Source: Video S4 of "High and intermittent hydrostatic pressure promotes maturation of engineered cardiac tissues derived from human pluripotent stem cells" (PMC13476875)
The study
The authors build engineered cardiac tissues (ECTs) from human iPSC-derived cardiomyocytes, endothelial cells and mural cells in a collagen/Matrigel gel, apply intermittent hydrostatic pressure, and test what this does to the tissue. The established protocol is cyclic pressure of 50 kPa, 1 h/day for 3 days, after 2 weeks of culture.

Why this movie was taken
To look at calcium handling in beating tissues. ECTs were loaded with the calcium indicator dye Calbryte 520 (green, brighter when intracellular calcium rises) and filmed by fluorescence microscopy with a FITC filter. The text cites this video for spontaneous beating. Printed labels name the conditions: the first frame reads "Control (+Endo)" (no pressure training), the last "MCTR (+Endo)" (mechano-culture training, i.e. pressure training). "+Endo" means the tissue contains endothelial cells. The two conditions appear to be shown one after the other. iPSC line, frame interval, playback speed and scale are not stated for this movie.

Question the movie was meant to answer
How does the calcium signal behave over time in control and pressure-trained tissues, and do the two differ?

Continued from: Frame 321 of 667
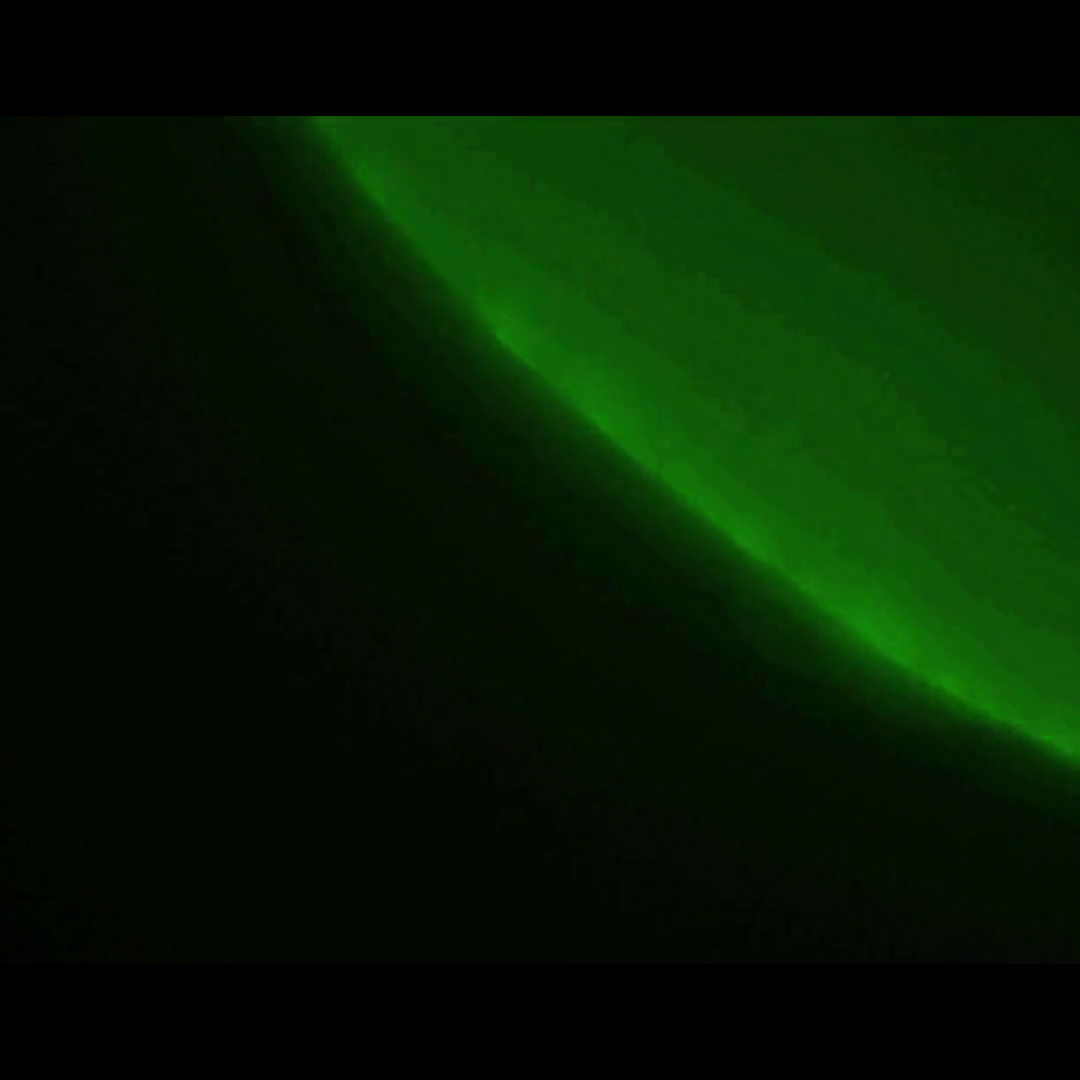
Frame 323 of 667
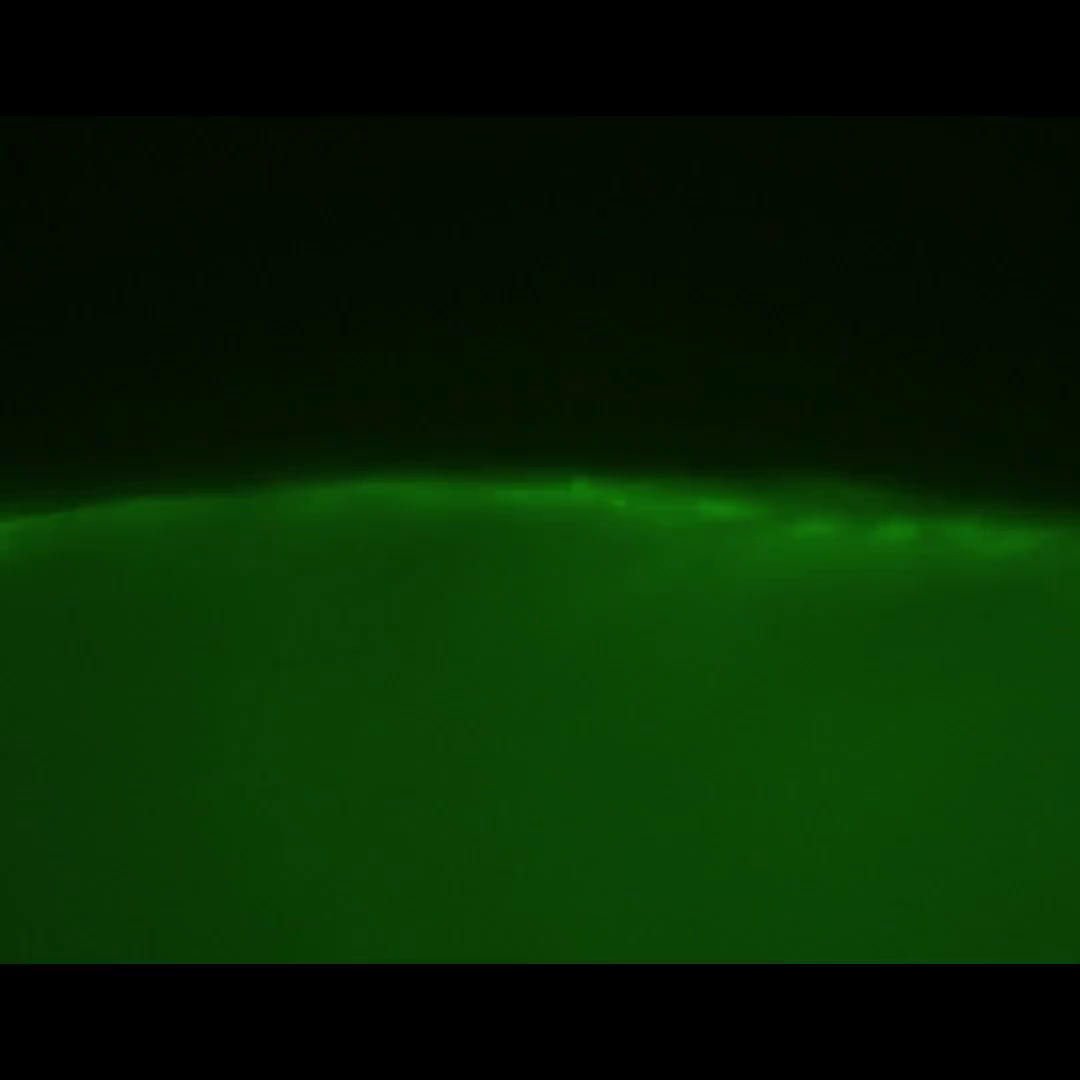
The recording now switches to a different tissue, so the change from frame 321 is a cut and not a calcium event. Frame 323 has no label, but since the last frame reads MCTR, this is almost certainly the pressure-trained tissue. The cut after 321 also supports the view that the final decay belonged to the control.

The trained tissue's cells hold a low, fairly even Calbryte signal in the interior, with a modestly brighter rim. They may be in diastole, but one frame cannot place them in the beat. Unlike the control's smooth band, the rim contains discrete bright patches, some stretched along the margin. These could be cells or clusters with more dye or higher calcium, including non-muscle or damaged cells; whether they pulse will help tell. Sharper focus could also reveal them, so they are not evidence of a training effect.

The rim is dimmer than the control's in its last, still decaying frame, but close to the control's own diastolic level. Neither comparison measures resting calcium, because loading, thickness and exposure may differ. Timing within each tissue is the safer comparison, against the control's roughly 41-frame cycle, if both clips play at the same rate.

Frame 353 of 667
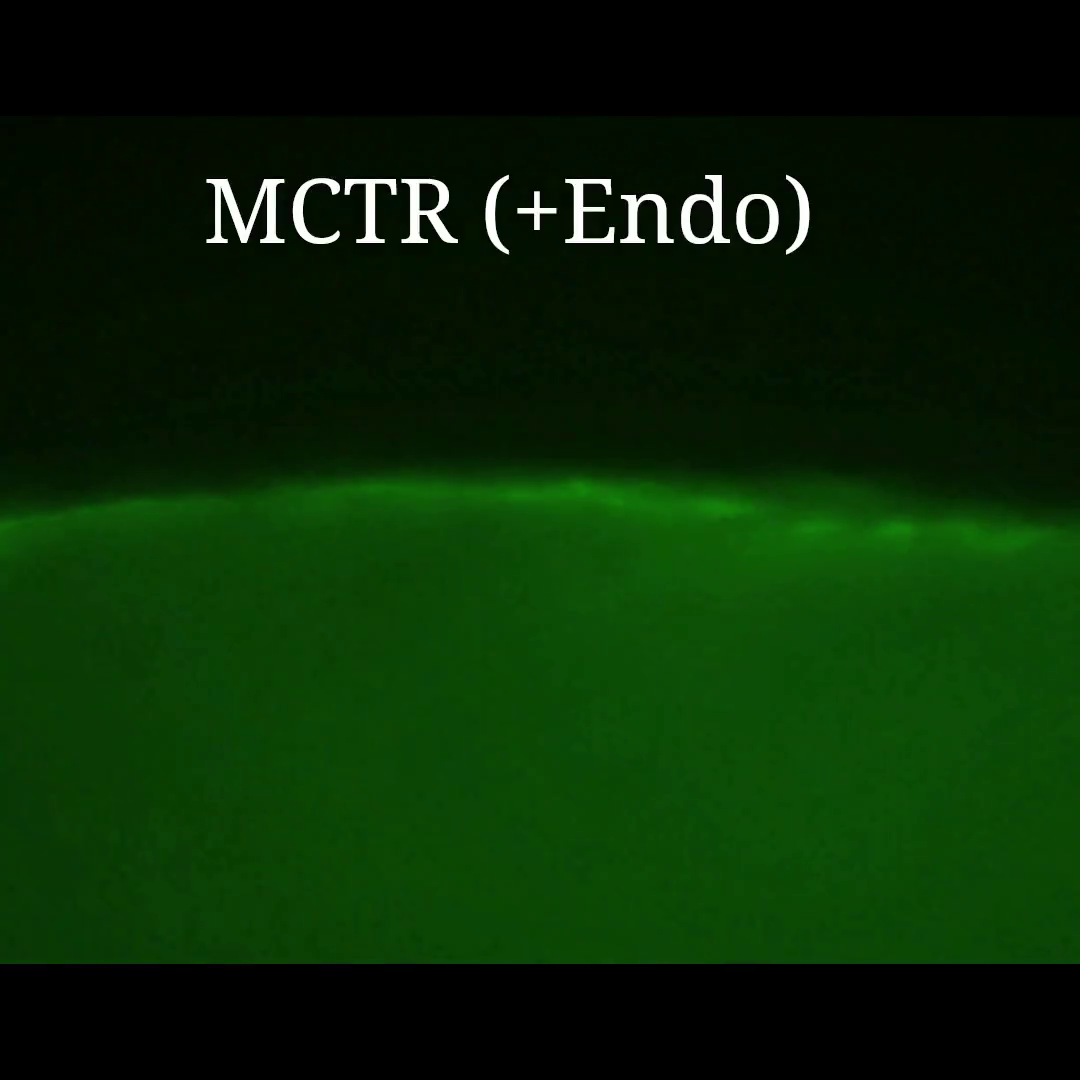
The pressure-trained cardiomyocytes fire a full spontaneous calcium transient and return to near diastole; the MCTR label now confirms the tissue's identity. Calbryte along the rim jumps by frame 328, is highest around 335 to 337, has lost about half its rise by 343 and is near its floor by about 349. It stays above half height for about 15 frames, against 17 to 20 in the control, so release plus clearance takes somewhat less time here, in playback frames. The cycle length needs another beat.

This margin moves far more than the control's. It starts outward only after calcium has begun to rise, is farthest out near 337, is still about four-fifths displaced at 343 although calcium is down by half, and is back by about 349. This lag is what myofilament contraction following troponin binding predicts. The outward direction probably means the whole tissue shifts or bulges as it shortens elsewhere. Mounting and the region filmed could explain the greater motion, so it does not show stronger force.

The whole rim responds together in time, but the stretch with the bright patches gains roughly half as much, relative to rest, as the plainer stretch. Less responsive cells or more resting dye there could explain this. Whether each patch pulses remains unclear.

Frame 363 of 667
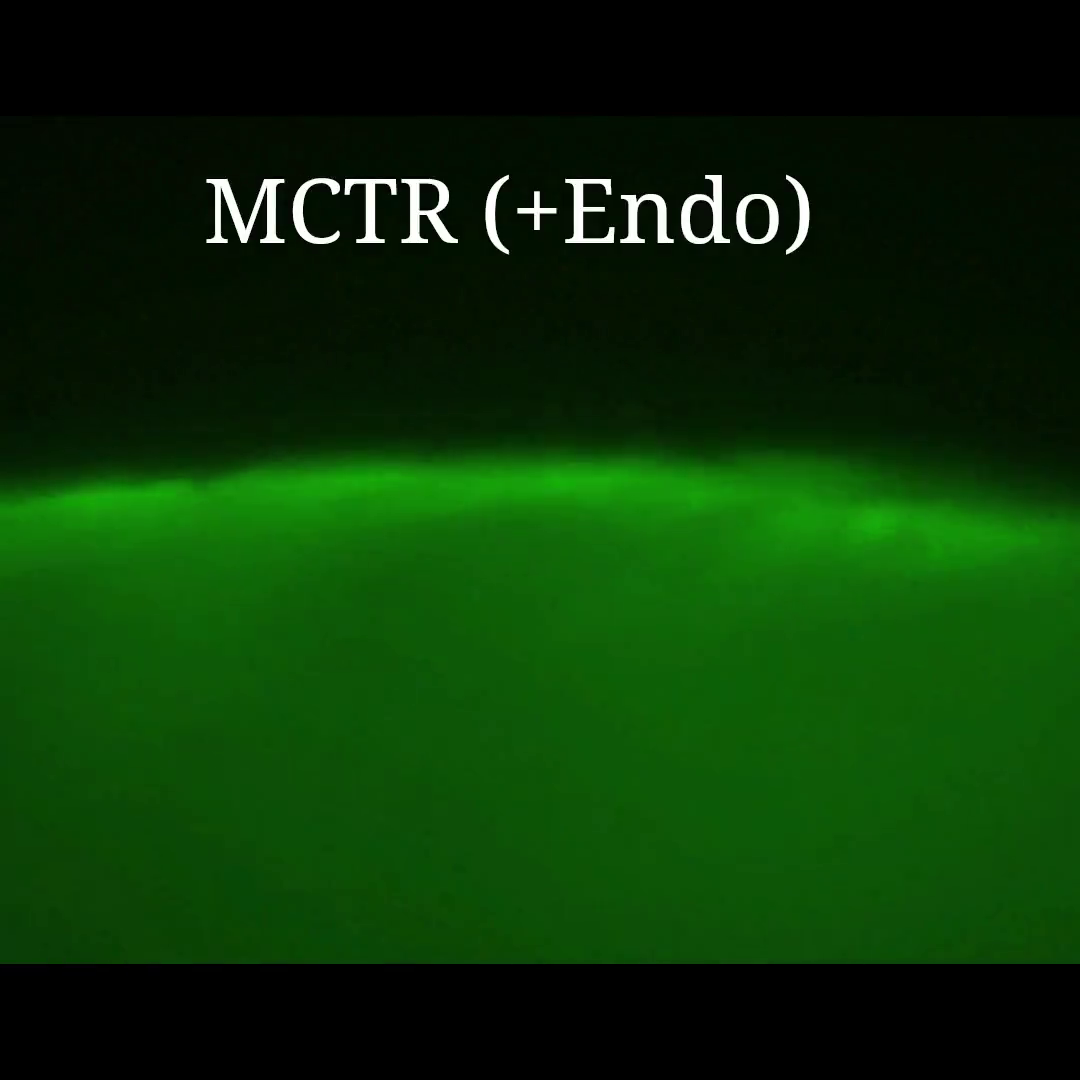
The pressure-trained cardiomyocytes leave diastole and fire their second filmed calcium transient. Calbryte stays near its floor through frame 356, is clearly raised by 360 and brighter still at 363, so ryanodine-receptor release has started and still outweighs removal. The previous onset fell between 323 and 328, giving a cycle of roughly 28 to 37 frames. That is shorter than the control's 40 or so, suggesting a faster pacemaker if both clips play at the same rate, but one interval from one tissue cannot show a training effect.

At 360 the margin has hardly moved although Calbryte is already up; by 363 it lies clearly farther out. Calcium therefore leads motion at the start of the beat as well as at its end, strengthening the case that troponin-triggered contraction causes the shift.

The whole visible rim is raised by 360, as good coupling predicts, though the first steps of spread were not caught. The bright patches blur as the tissue brightens and moves, so their own pulsing remains unresolved.

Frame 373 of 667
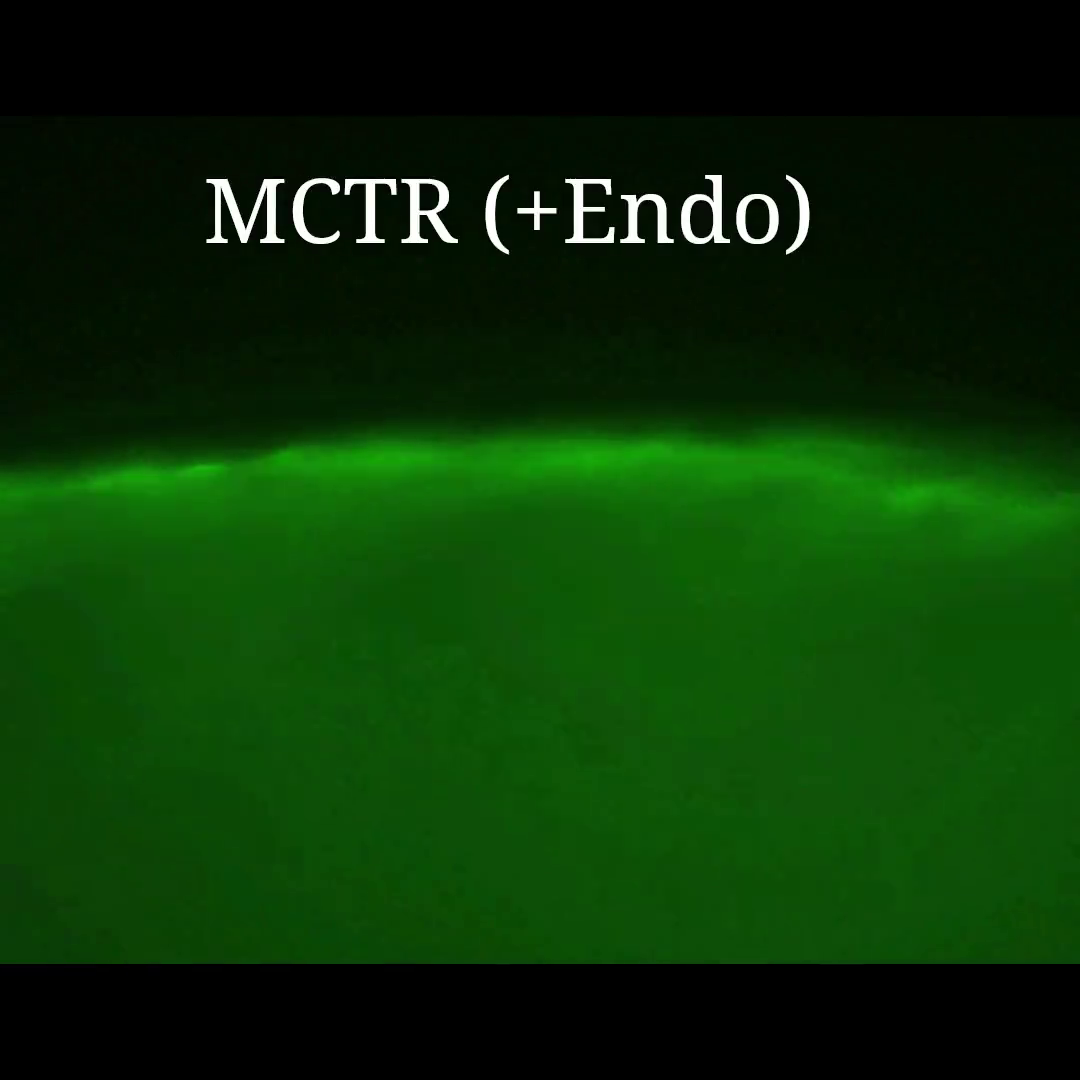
The pressure-trained cardiomyocytes carry their second transient through its peak and begin clearing calcium while still contracted. Calbryte along the rim rises until about frame 367, is slightly lower at 369 to 371 and clearly dimmer by 373, as expected once SERCA and the exchanger outweigh release. Half of the rise is lost about 31 frames after the same point in the previous beat. With the interval of about 33 frames between upstrokes, this makes a cycle still shorter than the control's 41, but from only two beats.

The margin moves outward until about 368 and stays there at 373 as calcium falls, repeating the lag expected of troponin-triggered contraction. Landmarks on both sides of the rim also slide the same way along it, and one end of the visible margin moves out farther than the other, so the tissue is probably being pulled and tilted as a whole by shortening elsewhere, more than bulging locally. The rim dims without an obvious lagging stretch, which fits intact coupling.

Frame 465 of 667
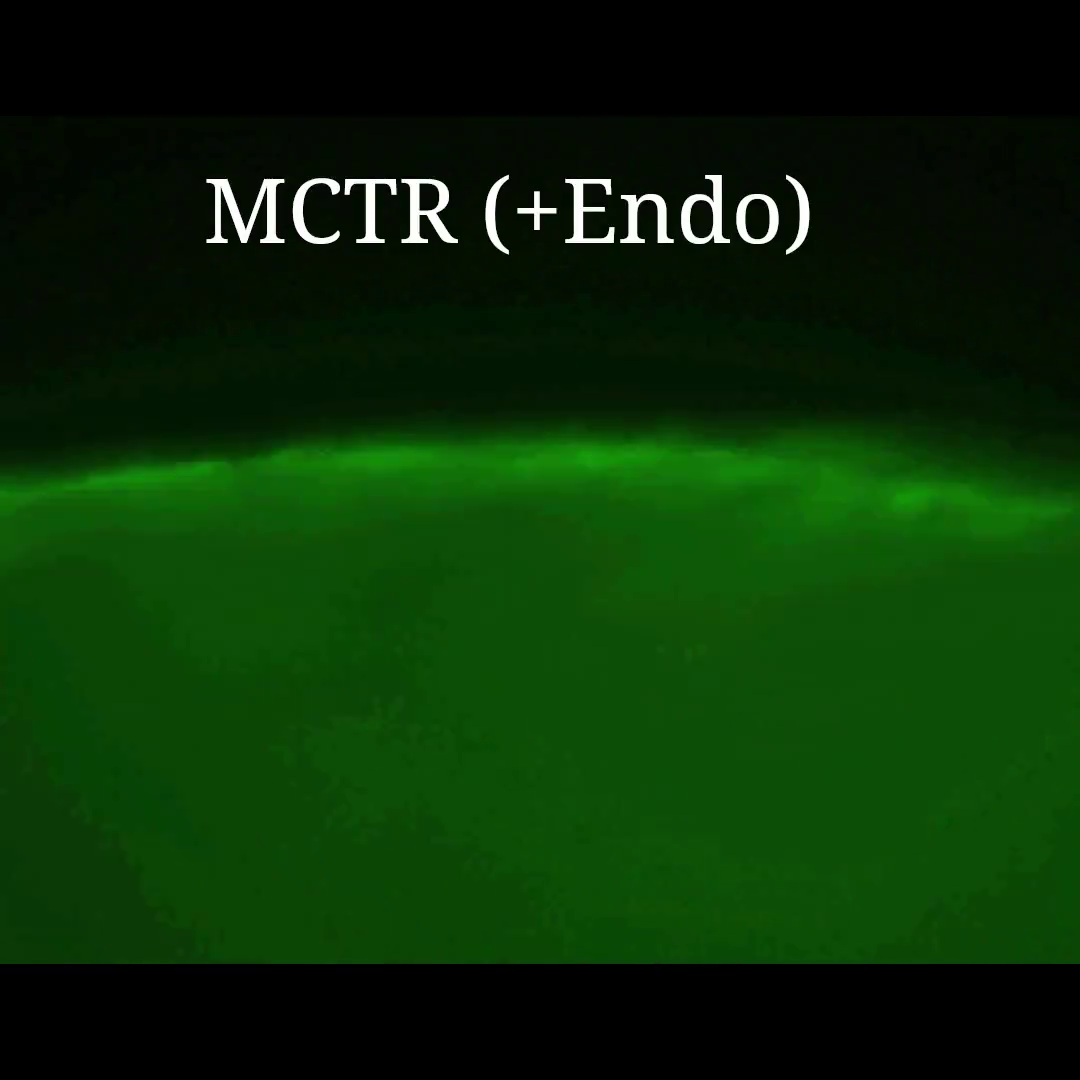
The pressure-trained cardiomyocytes keep beating spontaneously: two more transients start near frames 390 and 420, and a third near 450, which the cells are clearing at frame 465 while still contracted. In this last beat Calbryte is near its floor from about frame 443 to 449, bright by 451 to 454, peaks around 457 to 461 and has dropped by 465. The intervals are about 30 frames, so the faster pace than the control's 41 has persisted without a skipped beat. Diastole remains distinct, with no visible calcium overload.

These transients stay above half height for about 12 to 14 frames, against about 17 in the control. Faster SERCA uptake or a shorter action potential could explain this; in iPSC-cardiomyocytes, action potential duration and calcium relaxation time go together [PMC6695920]. The transient has shortened about as much as the cycle, though, so a faster rate by itself, or unequal playback, could be enough.

The margin is only partly displaced at 454, farthest out by 457 to 461, and still out at 465 as Calbryte falls. Excitation-contraction coupling thus keeps its order, calcium first and movement after, and the whole rim still responds together.

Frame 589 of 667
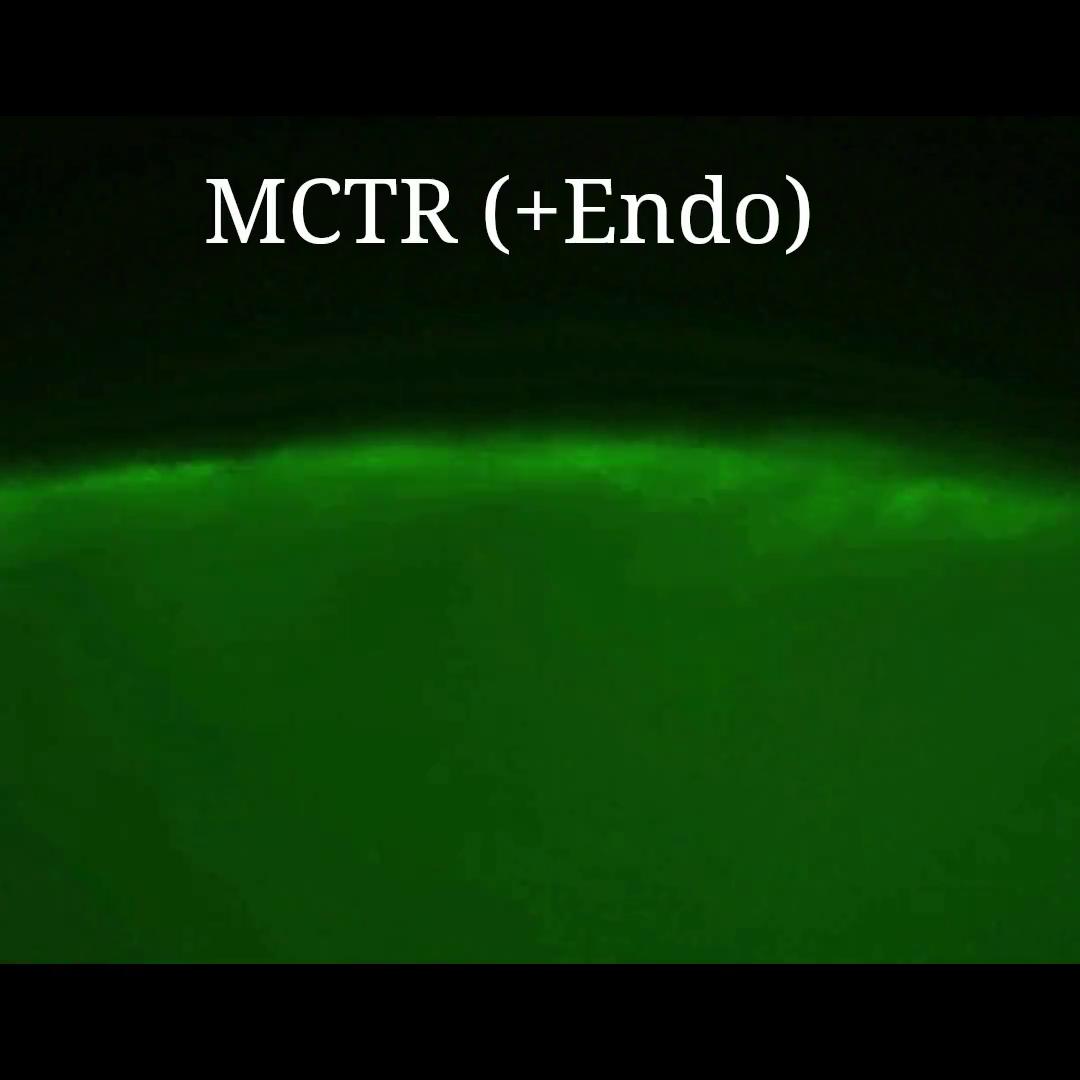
The pressure-trained cardiomyocytes are still pacing themselves, and their calcium cycle has not visibly changed since frame 465. They fire three more complete beats, with upstrokes near frames 482, 514 and 546, and a fourth near 577, which they are clearing at frame 589. Calbryte in this last stretch is falling at frame 559, near its floor from 563 to 573, raised by 577, highest around 581 to 583 and clearly lower by 589. The intervals are all about 32 frames, so the pace is steady and shorter than the control's 41, if playback is equal.

Each beat still ends in a flat diastole, so SERCA and the exchanger probably keep balancing entry and release.

At 577 the whole rim has brightened while the margin is still at its resting position. The margin is displaced by 581, stays out at 589 as calcium falls, and had relaxed by 563 in the preceding beat. Calcium-triggered contraction therefore repeats reliably, and the margin travels as far as in the first trained beats, without obvious fatigue or uncoupled stretches. One tissue per condition still cannot attribute the faster pace to training.

